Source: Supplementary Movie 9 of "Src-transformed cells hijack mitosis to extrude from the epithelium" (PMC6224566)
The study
The authors express the oncogene vSrc, or modified versions of proteins thought to act downstream of it, in scattered cells of the enveloping layer (EVL), the simple squamous epithelium covering the early zebrafish embryo, and film what happens to those cells.

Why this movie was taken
It tests a modified junction protein without vSrc. Embryos were injected with two constructs: Cherry-Wee1 with constitutively active Cdc25 (CA-Cdc25), a pair used to hold cells at the G2/M transition, and p120-mutEE with Anillin-GFP. p120-mutEE is p120-catenin, an adherens junction component, mutated to mimic permanent phosphorylation at two Src target sites. Red is Cherry-Wee1; green is Anillin-GFP, a scaffold protein of the cytokinetic ring; overlap looks yellow. Expression is mosaic, so cells may carry one construct, both or neither. One panel, live confocal imaging, apparently a surface (xy) view. The printed clock (h:min:s) runs from 0:00:00 to about 1:55:19, although the legend says movies were taken over 4 h. Scale bar 20 µm.

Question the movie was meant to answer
Where is Anillin-GFP over time in cells expressing these constructs, and what happens to those cells?

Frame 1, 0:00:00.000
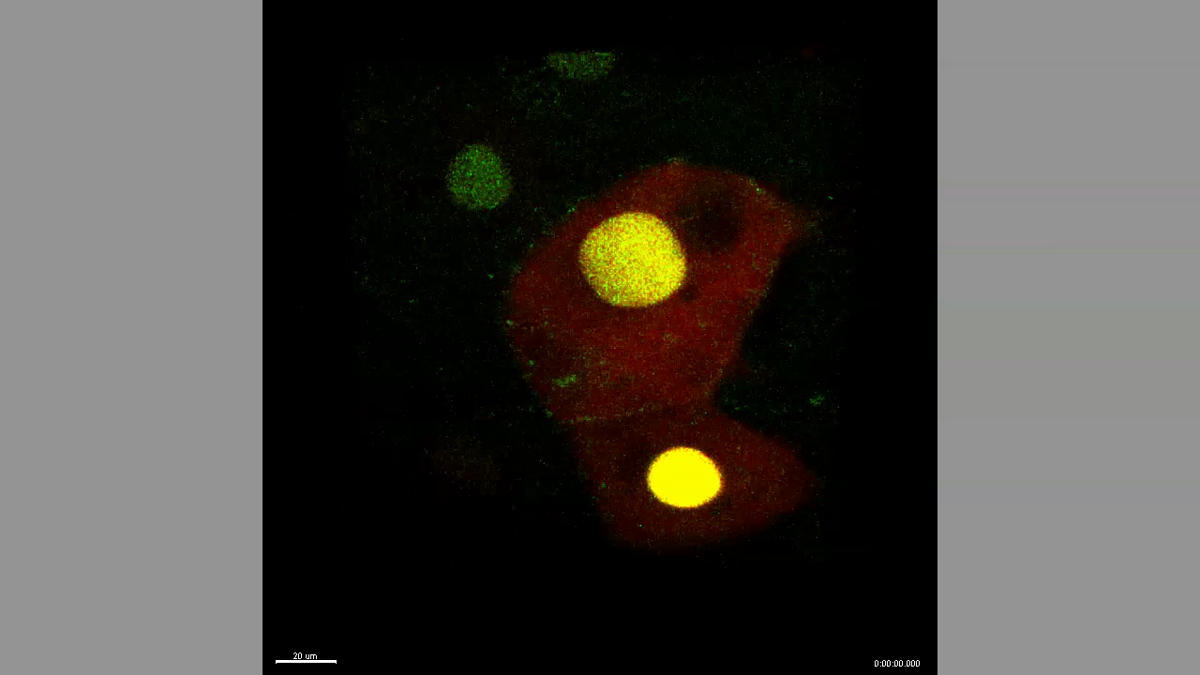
The enveloping layer is a one-cell-thick sheet of flat cells that seals the embryo's surface, held together by cadherin junctions whose stability p120-catenin supports. In other cells anillin is mainly nuclear in interphase and reaches the cortex at mitosis, where it links RhoA, actin, myosin and septins in the cytokinetic ring; frog epithelia also keep some at interphase junctions [PMC6424563]. Anillin co-precipitates with p120 in cultured mammalian cells [PMC5192218]. Wee1 inhibits Cdk1 and Cdc25 reactivates it, so expressing both is meant to hold cells at the threshold of mitosis. The experiment asks whether the phosphomimetic junction protein can move anillin, and change the cell's fate, without vSrc.

Two adjoining cells currently carry both constructs, and their nuclei are intact: Anillin-GFP and Cherry-Wee1 are concentrated together inside smooth, sharply bounded nuclei, with Wee1 also spread dimly through the cytoplasm. Neither cell has entered mitosis, which fits a G2/M hold but does not prove one. The larger cell's nucleus is about 34 by 31 µm. Its partner's is only 25 by 20 µm, close to that of a neighbour with little or no Wee1, so the constructs alone do not explain the large nucleus; extra DNA or simply a bigger cell might. A little anillin already dots the border between the pair and the larger cell's edge. Both cells remain broad and in contact, with no sign of rounding. p120-mutEE itself is not visible; Anillin-GFP only implies its presence.

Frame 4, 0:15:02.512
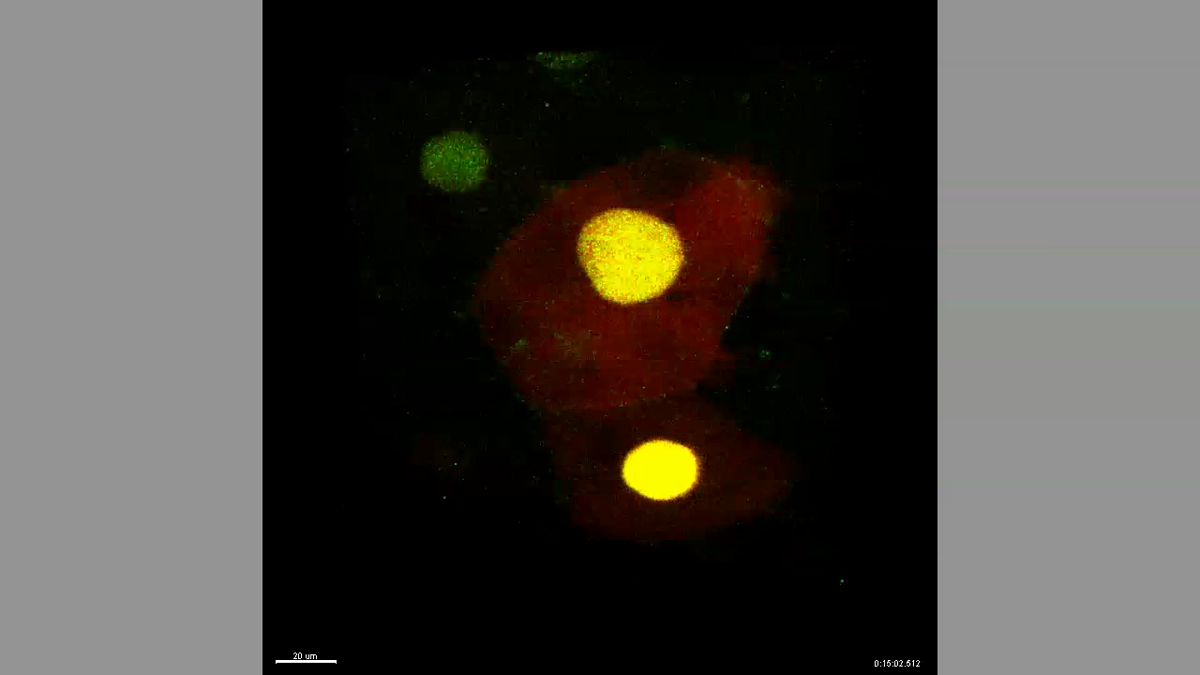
Both double-expressing cells stay in interphase for these 15 minutes. Their nuclear envelopes still confine Anillin-GFP and Cherry-Wee1 behind sharp edges, so neither has entered mitosis. That remains compatible with a G2/M hold, though 15 minutes is too short to distinguish a hold from ordinary interphase. Anillin has not moved to the cortex in bulk: only sparse dots remain along the border between the pair, no stronger than before. If p120-mutEE is acting on anillin, its effect is not yet visible.

The larger cell is quietly rearranging inside. As the tissue drifts, its nucleus shifts several micrometres relative to the cell's margins and becomes slightly angular. The nearby Wee1-poor region moves toward the cell's edge, and may be a vacuole or a deeper cell pressing up from below. The nucleus is probably being pushed or pulled by cytoskeleton or neighbours, not preparing to divide. Both cells stay broad and attached, with no rounding or extrusion.

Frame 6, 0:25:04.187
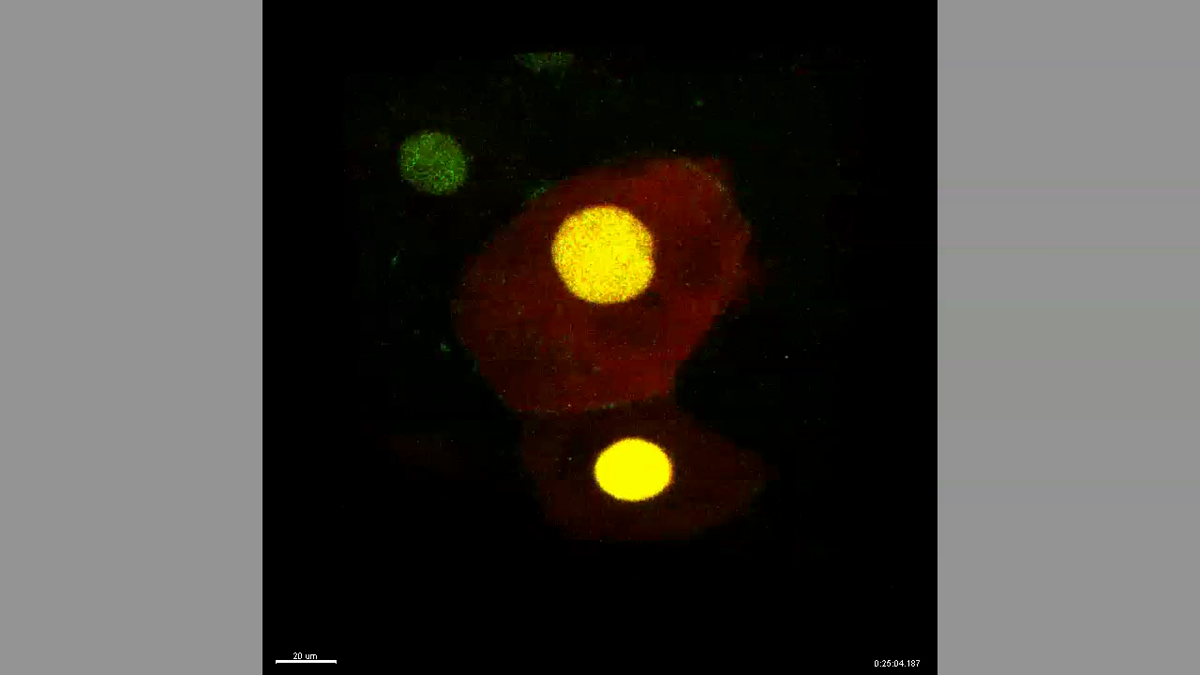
The double-expressing pair remains in interphase at 25 minutes. Both nuclei still hold Anillin-GFP and Cherry-Wee1 behind sharp boundaries, so neither envelope has broken down. This extends the case for a G2/M hold but cannot settle it, because 25 minutes is short for an interphase.

Anillin begins to build up where the two cells meet. Its excess along their shared border roughly doubles over these 10 minutes, while the nuclear signal rises by only a few per cent, so general brightening does not explain the gain. The line is still faint and dotted, and the nuclear pool is not visibly drawn down. Recruitment by p120-mutEE would look like this, but so would a normal junctional pool becoming visible as the construct accumulates, and either cell could supply it.

The larger cell's nucleus has lost its angular outline and become rounder, with a slight notch on one side. That reversal supports passive deformation rather than preparation for mitosis. The Wee1-poor area near the cell's edge has faded, while dim patches lie beside and below the nucleus, perhaps reflecting moving deep cells or local changes in cytoplasmic thickness. The pair drifts together, still broad and attached, with no sustained rounding or extrusion.

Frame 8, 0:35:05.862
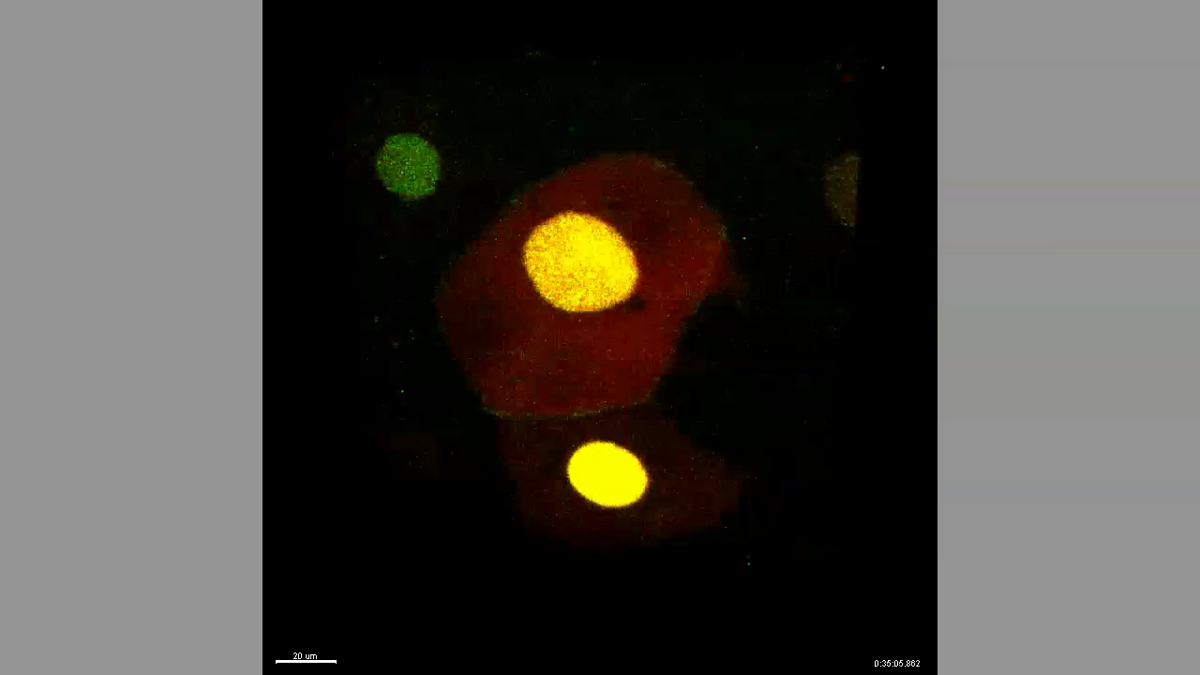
Both double-expressing cells stay in interphase through 35 minutes. Their nuclear envelopes remain intact, so Anillin-GFP and Cherry-Wee1 are still held behind sharp edges.

Both nuclei enlarge. In this interval the larger one gains about 10% in projected area and the smaller about 6%, by growing or by flattening. The larger nucleus also stretches from nearly round to an oval of roughly 38 by 32 µm and loses its notch, while the smaller cell's already oval nucleus tilts toward a similar diagonal. Such alignment in two attached neighbours suggests a shared tissue stress or flow, perhaps transmitted through their junctions and cytoskeleton, rather than a cell-cycle step. A small Wee1-poor spot persists against one end of the larger nucleus, possibly a vesicle or vacuole.

Anillin along the border between the pair becomes more continuous, though it is still faint. The larger nucleus looks poorer in anillin relative to Wee1, but this is not export: its total anillin rises by about 8% as it enlarges, while Wee1 climbs a little faster. The larger cell's jagged outer corner has smoothed, yet both cells remain broad and attached, with no extrusion.

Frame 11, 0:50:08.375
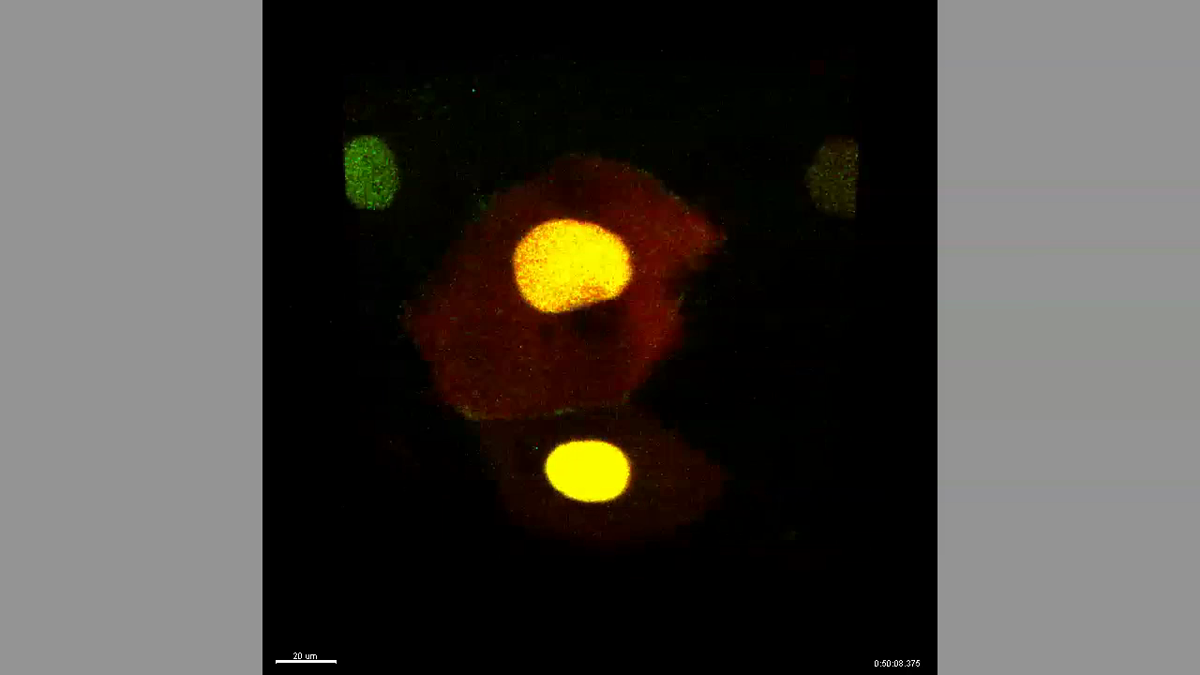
Both double-expressing cells are still in interphase at 50 minutes, and the larger one's nucleus is being indented. The small Wee1-poor spot beside it expands over the last 10 minutes into a patch roughly 15 µm across. The adjoining nuclear side first slants, then flattens and turns slightly concave. Something that excludes Wee1 probably presses on the envelope: a growing vacuole, or a deeper cell bulging from below. The envelope bends but does not leak, so this is deformation, not breakdown.

The smaller nucleus turns back from its diagonal, so the earlier alignment was transient and weak evidence for a shared stress; it goes on enlarging slightly, while the larger one has stopped. Anillin in the larger nucleus holds steady. At the border between the pair it peaks near 40 minutes as an almost continuous faint line, then becomes patchy again, so the junctional pool fluctuates and bulk cortical recruitment has not begun. The larger cell's margin becomes more angular, with a notch near the Wee1-poor patch and a short projection, perhaps from neighbours pulling. The cell stays spread, without rounding or extrusion.

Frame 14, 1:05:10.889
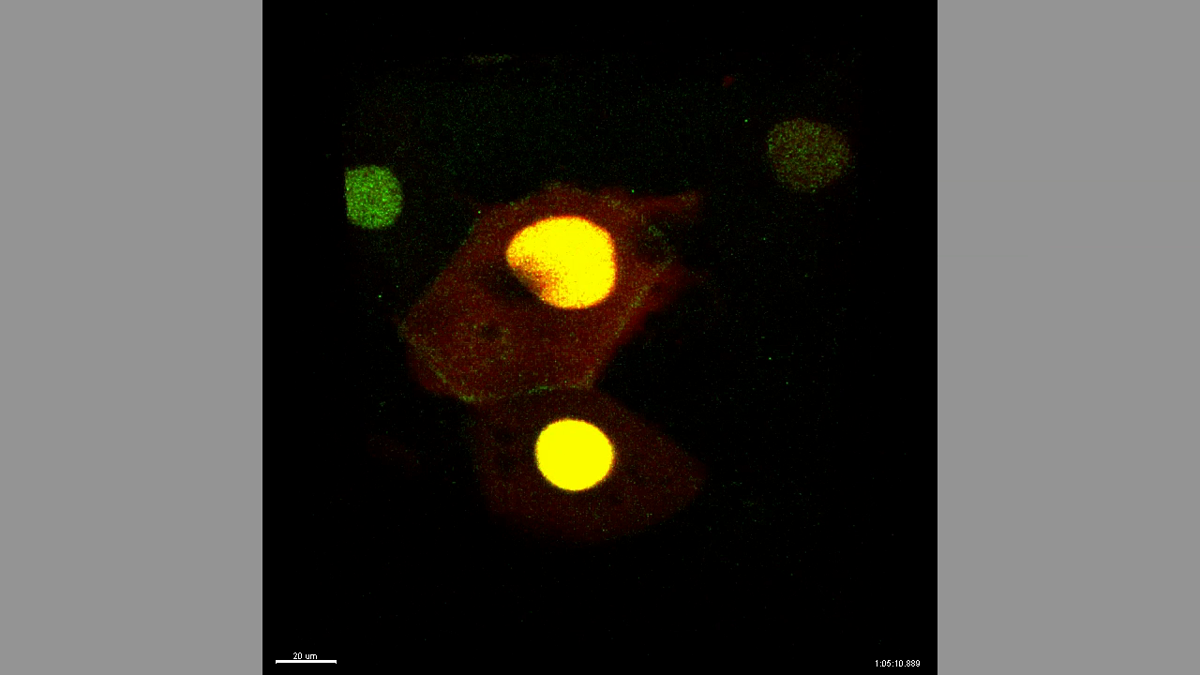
The larger cell is beginning to contract within the sheet while still in interphase. Its main body shortens from just over 80 to under 70 µm between its far margin and the shared border, mostly in the last 5 to 10 minutes, with the smaller cell's nucleus following inward. Its outline straightens into a polygon, and anillin now forms broken lines along several margins. The gain stands out from the tissue on either side of the line, so it is real cortical anillin rather than the noisier background of these frames.

Wee1-filled cytoplasm extends beyond the anillin line on two sides and in a finger-like projection. The junctional ring may be tightening while basal cytoplasm spreads under neighbours; that now seems likelier than neighbours pulling. If so, p120-mutEE could be promoting actomyosin tension, though this single view cannot prove it.

The nuclear dent moves round to another side without envelope breakdown, and most anillin stays nuclear. The nucleus also starts to shrink in outline, losing about 12% of its projected area in the last 10 minutes, so it is probably being squeezed along with the cell. The smaller cell's nucleus rounds up, but that cell stays spread. Neither cell has extruded.

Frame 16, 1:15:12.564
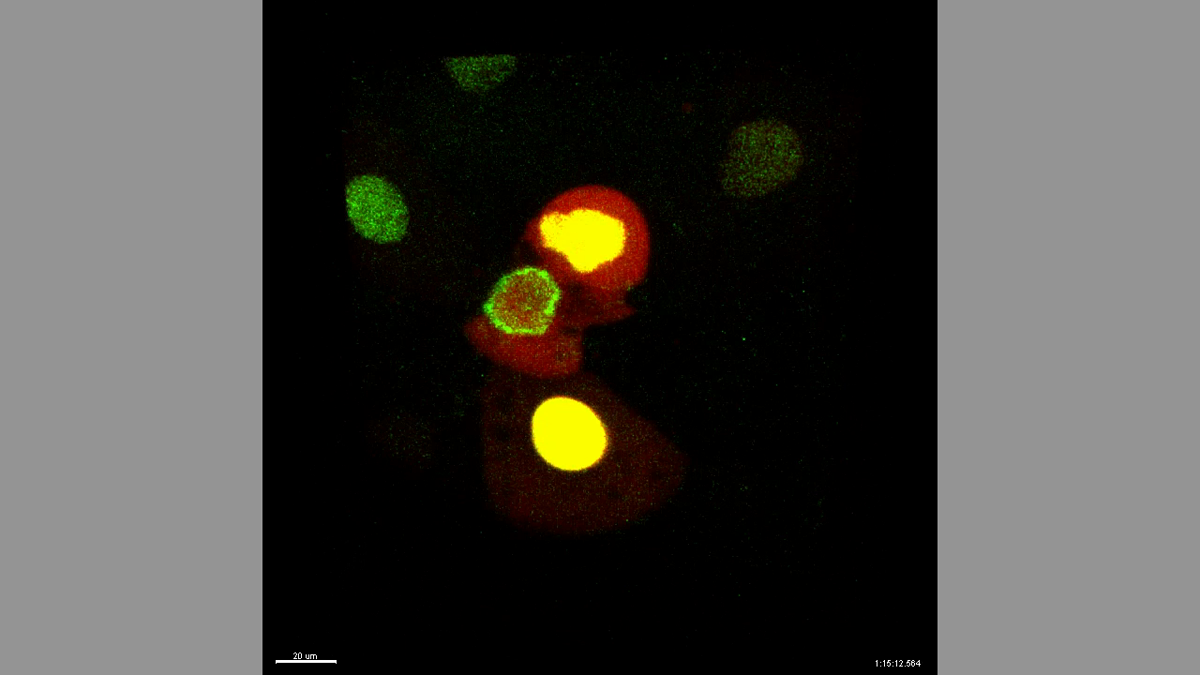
The larger cell is now constricting strongly and probably starting to extrude. Its anillin ring closes from roughly 90 by 70 µm to under 40 µm across in the first five minutes, then to about 25 µm, becoming brighter and nearly continuous. Actomyosin is probably pulling along the junctional belt, with anillin as scaffold. Shrinkage concentrates anillin already there, and new recruitment may add to it. The neighbours also carry some anillin, so they could contribute to the ring from their side.

The ring follows the cell's outline rather than cutting between two nuclei. In the paper's movie of a normal EVL division, anillin leaves the nucleus first and then forms a straight band across the middle, so this is not cytokinesis. It resembles the paper's vSrc cell, where anillin also closes in from the outline around a sealed nucleus. The displaced cytoplasm gathers into lobes outside the ring; without depth, they could lie below or above the sheet. One lobe carries the single nucleus, now crumpled and about half its previous projected area, but still retaining anillin and Wee1.

Surrounding anillin-positive nuclei shift inward, and the smaller double-expressing cell is stretched toward the ring: its nucleus moves about 6 µm that way while its far edge hardly moves. Its anillin stays nuclear, so carrying both constructs does not make constriction simultaneous. Complete detachment is not yet visible.

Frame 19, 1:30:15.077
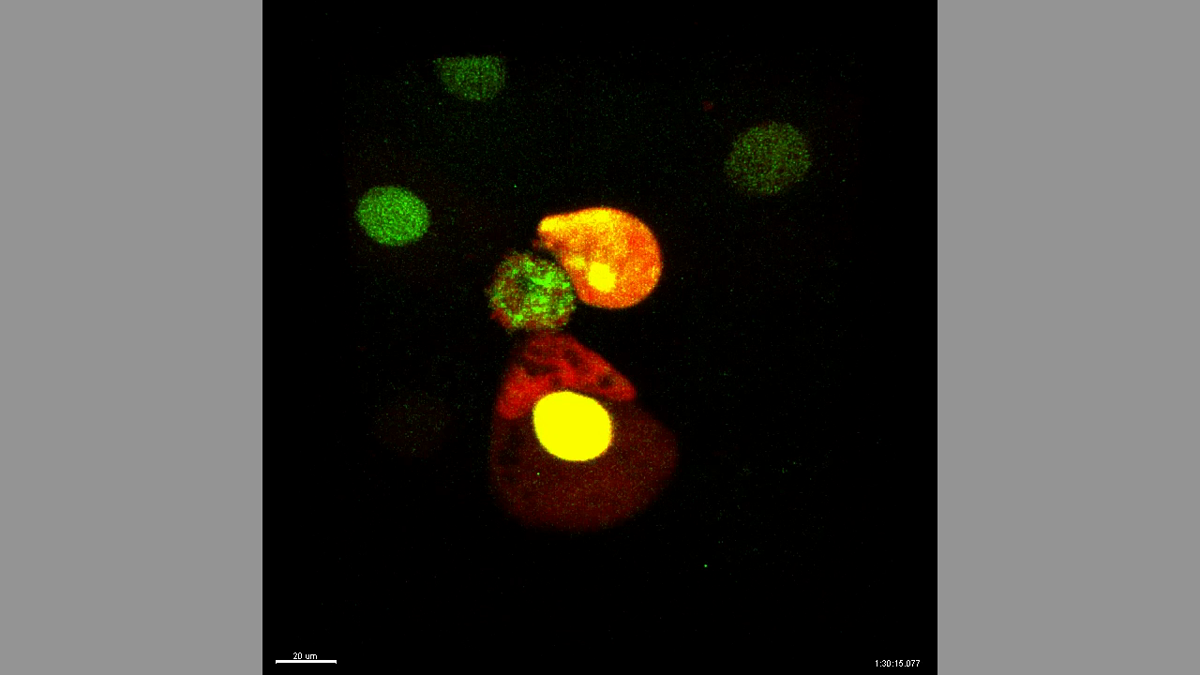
The larger cell's nucleus is losing its barrier while the constriction stalls and then gives way. By 1:20 the anillin ring has tightened only slightly more, to about 20 µm, and its interior fills with anillin. The total in this patch rises by about 30% in those five minutes, so it is recruiting anillin and not only concentrating it. In frog epithelia overexpressed anillin also builds an actomyosin network across the cell surface [PMC6424563].

The crumpled nucleus begins to leak by 1:20, when anillin and Wee1 rise in the cytoplasm around it. By 1:25 both fill the rounded lobe, leaving bright residual clumps. In the paper's normal EVL mitosis anillin disperses evenly from a round nucleus, whereas this release is uneven and follows crumpling, so rupture or cell death is at least as likely as mitotic envelope breakdown. The lack of a bright cortical rim on the lobe decides nothing, because that normal cell shows only a faint edge before its furrow.

By 1:30 the ring has given way to a patchy disc nearly 30 µm across, so its tension has probably relaxed. An anillin-poor lobe full of Wee1-free holes spreads over the smaller cell's nucleus. The disc still contains Wee1 and touches both lobes, so no separation is visible. The smaller cell stays stretched toward the disc, with its nucleus intact.

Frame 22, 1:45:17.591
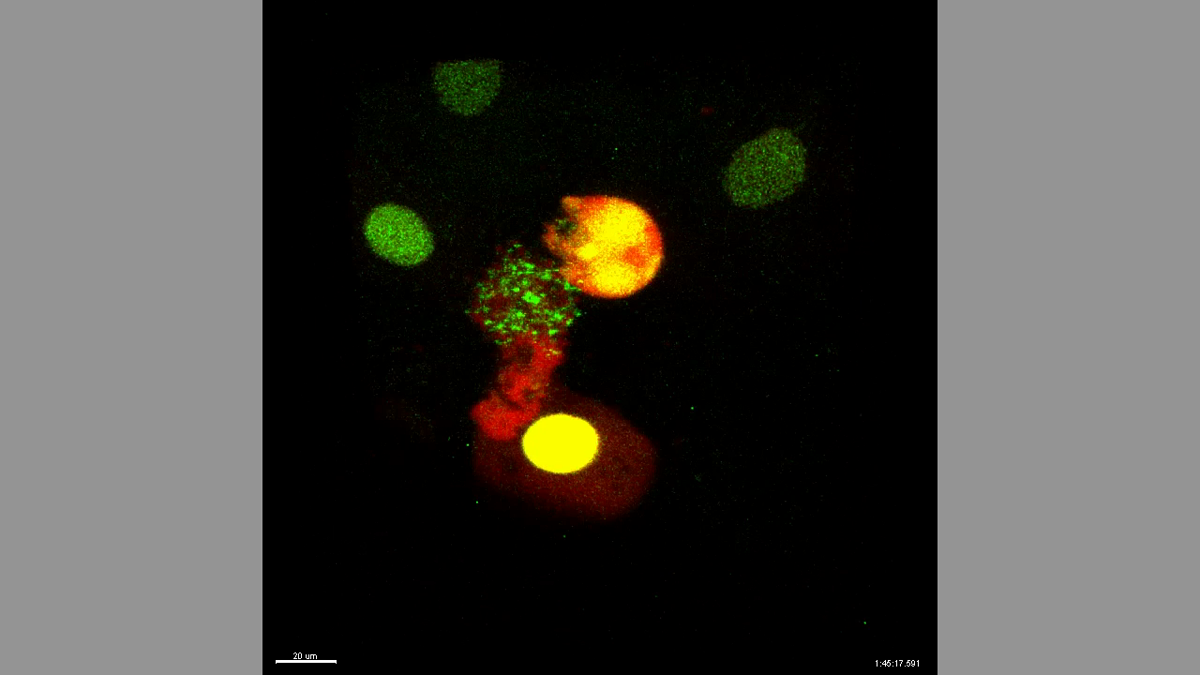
The larger cell fails to recover its constriction and is probably dying, whether or not it is also being shed. The anillin-bearing patch keeps relaxing, spreading from about 29 to 35 µm, while its dense mesh breaks into scattered clumps. Its total anillin hardly changes, so the protein is being spread and regrouped rather than lost. This suggests an actomyosin network that has lost tension and come apart. No new ring forms.

The lobe that received the nuclear contents first rounds up, then frays on the side facing the patch by 1:45, with holes opening there. Its anillin gathers into broad patches, and no division furrow appears 20 minutes after the nucleus spilled, so death or rupture now looks likelier than mitosis, although a cell arrested in mitosis would not furrow either. The anillin-poor lobe narrows into a lumpy column that meets the patch, with a rounded piece at its far end.

The smaller cell keeps its nucleus sealed, so the neighbour's collapse has not spread to it in that sense. From 1:40, however, its nucleus flattens and loses nearly a fifth of its projected area, and its far edge dims and draws in by about 5 µm. The cell is probably shrinking toward the gap or tilting out of the imaged depth.

